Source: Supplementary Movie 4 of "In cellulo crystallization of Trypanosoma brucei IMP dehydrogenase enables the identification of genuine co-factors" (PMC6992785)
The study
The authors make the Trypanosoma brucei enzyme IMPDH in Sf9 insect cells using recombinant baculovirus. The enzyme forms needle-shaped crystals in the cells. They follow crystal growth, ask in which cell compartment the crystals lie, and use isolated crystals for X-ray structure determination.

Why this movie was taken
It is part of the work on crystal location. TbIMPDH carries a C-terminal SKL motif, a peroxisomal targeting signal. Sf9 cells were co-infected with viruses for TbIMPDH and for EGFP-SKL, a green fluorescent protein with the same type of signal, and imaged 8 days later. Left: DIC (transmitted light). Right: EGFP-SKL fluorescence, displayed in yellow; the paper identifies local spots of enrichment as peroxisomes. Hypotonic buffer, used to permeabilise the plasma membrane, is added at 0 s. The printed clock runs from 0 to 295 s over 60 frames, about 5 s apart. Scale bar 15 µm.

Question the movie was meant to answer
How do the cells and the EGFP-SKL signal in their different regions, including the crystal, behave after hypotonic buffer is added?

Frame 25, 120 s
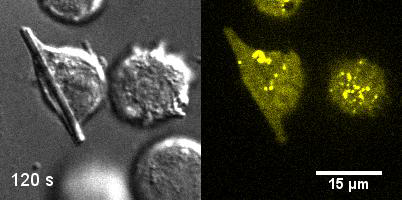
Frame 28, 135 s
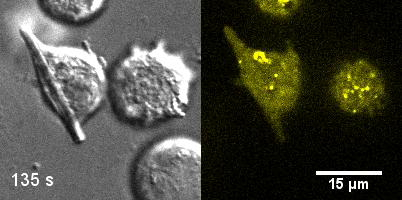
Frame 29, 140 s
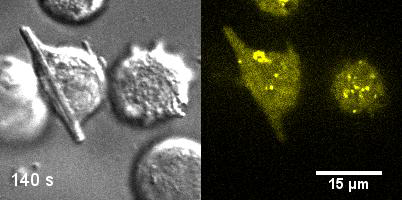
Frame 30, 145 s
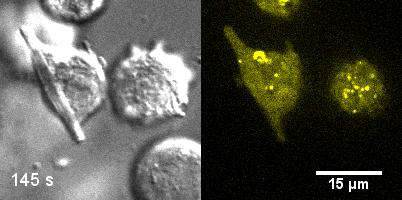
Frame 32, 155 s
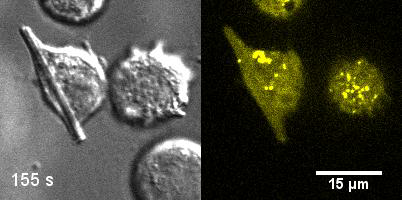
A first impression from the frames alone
The effective hypotonic challenge may start near 115-120 s, not at the printed 0 s. Seen: a large out-of-focus body stays in the same place from 0 to 115 s, is gone at 120 s, and bodies then come and go from frame to frame. A focus shift follows at 125-130 s, and all cells start swelling together at 165-170 s. A still bath followed by abrupt flow suggests that the main fluid disturbance, perhaps the real exchange at the cells, began near 115-120 s. This revises my earlier reading of gradual mixing from 0 s. If so, the apparent 160 s of resistance is mostly not resistance, and the interval from dilution to lysis is far shorter.

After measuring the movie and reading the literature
Movie clock does not start at buffer addition
In this one recording the printed clock probably starts well before the lysis buffer is added: three of the four panels in the paper's own figure place the addition near 155 s, about ten seconds before the fluorescence of all three measured cells begins to fall, although the fourth panel does not fit.

Limits first. Buffer arrival was not measured: there is no log, tracer or repeat, and figure panels were matched to movie frames by eye. Everything below concerns one recording and three fluorescent cells.

The reader's observation holds. For 115 s the bath is still: DIC frame difference is 8.59 +/- 0.12 and EGFP is steady in 3 of 3 cells. The blurred body stays in place, apart from slight creep after about 75 s. At 120 s it is gone, the difference rises about 115 SD, and bodies cross the field until about 210 s. At 125-150 s the spindle and right cells dim to 0.89 and 0.74 of baseline, then return to 1.03 and 1.01 by 155 s. Recovery points to focus or optics rather than leakage.

All three cells begin to lose diffuse EGFP by 165 s, and the right cell's lower rim moves outward at 170 s, not before. What follows differs: the crystal-bearing cell falls to 0.08 at 185 s, the upper cell to 0.31, and the right cell to 0.41 before rebounding to 0.63. So the onset is common, but emptying is seen in 1 of 3.

The interpretation is partly right. Printed 0 s is very unlikely to be the addition, but 115-120 s is probably not it either. Figure 3d shows the same field at -30, +15, +25 and +50 s. The three later panels match frames 35, 37 and 42, each placing addition at 155 s, although the supplementary description says 0 s. The simplest account is a movie clock started at recording and a figure clock started at addition. The 120-150 s motion may then be dish handling; its cause is untested, and the Methods do not describe the addition.

One panel of four speaks against a consistent zero. The -30 s image still contains the static body, so it comes from 115 s or earlier, probably 60-115 s. Were it from 85-90 s, it would support the reader's 115-120 s. Against that stand three panels and 45 s without swelling or lasting loss; kidney cells swell with a time constant of 0.65 s in half-strength PBS (PMC2809319), though they are a different system. Early addition at a distance, with slow mixing, is not excluded.

The consequence is small. The apparent 160 s of resistance is probably a clock artefact, already visible from the paper's figure. What remains new is only the labelling mismatch. The conclusion about crystal location does not depend on it. The three other movies have no buffer addition and cannot test it.

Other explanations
1. Full exchange at the cells at 115-120 s (the reader's reading). For: abrupt motion there; the -30 s panel would agree if it were frame 18 or 19 (85-90 s), within its allowed range of 13-24. Against: 3 of 4 panels give 155 s; no outward rim movement for 50 s and no lasting EGFP loss for 45 s. Probability 0.12.
2. Addition begins near 115-120 s at a distance, in steps or with slow mixing, and reaches the cells near 155-160 s. For: long flow followed by a common response. Against: the authors' three labels. Not excluded; probability 0.25 that some hypotonic buffer was in the dish before 150 s (overlaps with the favoured reading).
3. Addition at printed 0 s, with slow mixing or 160 s of resistance. For: clock and description. Against: still bath and flat EGFP for 115 s; a -30 s panel from the same take. Probability 0.05.
4. A resting cell merely came loose without flow. For: the body creeps after 75 s. Against: many bodies pass afterwards and DIC background changes. Probability 0.03.
5. Two recordings joined, or an acquisition pause, at 115/120 s. For: would explain the abrupt change and the odd -30 s label. Against: in-focus cells and spot patterns continue (right-cell correlation 0.977 to 0.963). A short pause cannot be excluded; probability 0.07.

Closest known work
PMC6992785 (source, opened): nearest. Same field in Fig. 3d on an addition-relative clock, so the late addition is already shown there. Left as new: only the explicit mismatch between movie clock and figure clock, and that 1 of 4 panels does not fit the zero from the other three.
PMC6733880 (passages opened): mammalian cells in water swell within minutes and peroxisomes do not measurably swell; same type of treatment, other cells, no clock issue.
PMC2809319 (passages opened): kidney cells in half-strength PBS swell with a time constant of 0.65 s; supports a fast response, but another cell type and dilution.
PMC10894269 (passages opened): IMPDH crystals in the cytosol with or without a peroxisomal signal; no permeabilisation time course in the passages seen.

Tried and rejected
My earlier wording that 'the cells burst within seconds': rejected, only 1 of 3 empties and the right cell keeps about half its diffuse EGFP. EGFP dip at 125-150 s as first leakage: rejected, it recovers by 155 s. Thresholded cell area for swelling: follows intensity and focus. DIC correlation for onset: confounded by passing bodies, e.g. 0.233 for the lower-right cell at 165 s. Computed figure-to-frame matching: no figure file found in the sandbox. Exact frame of the -30 s panel: only narrowed to about 13-24.

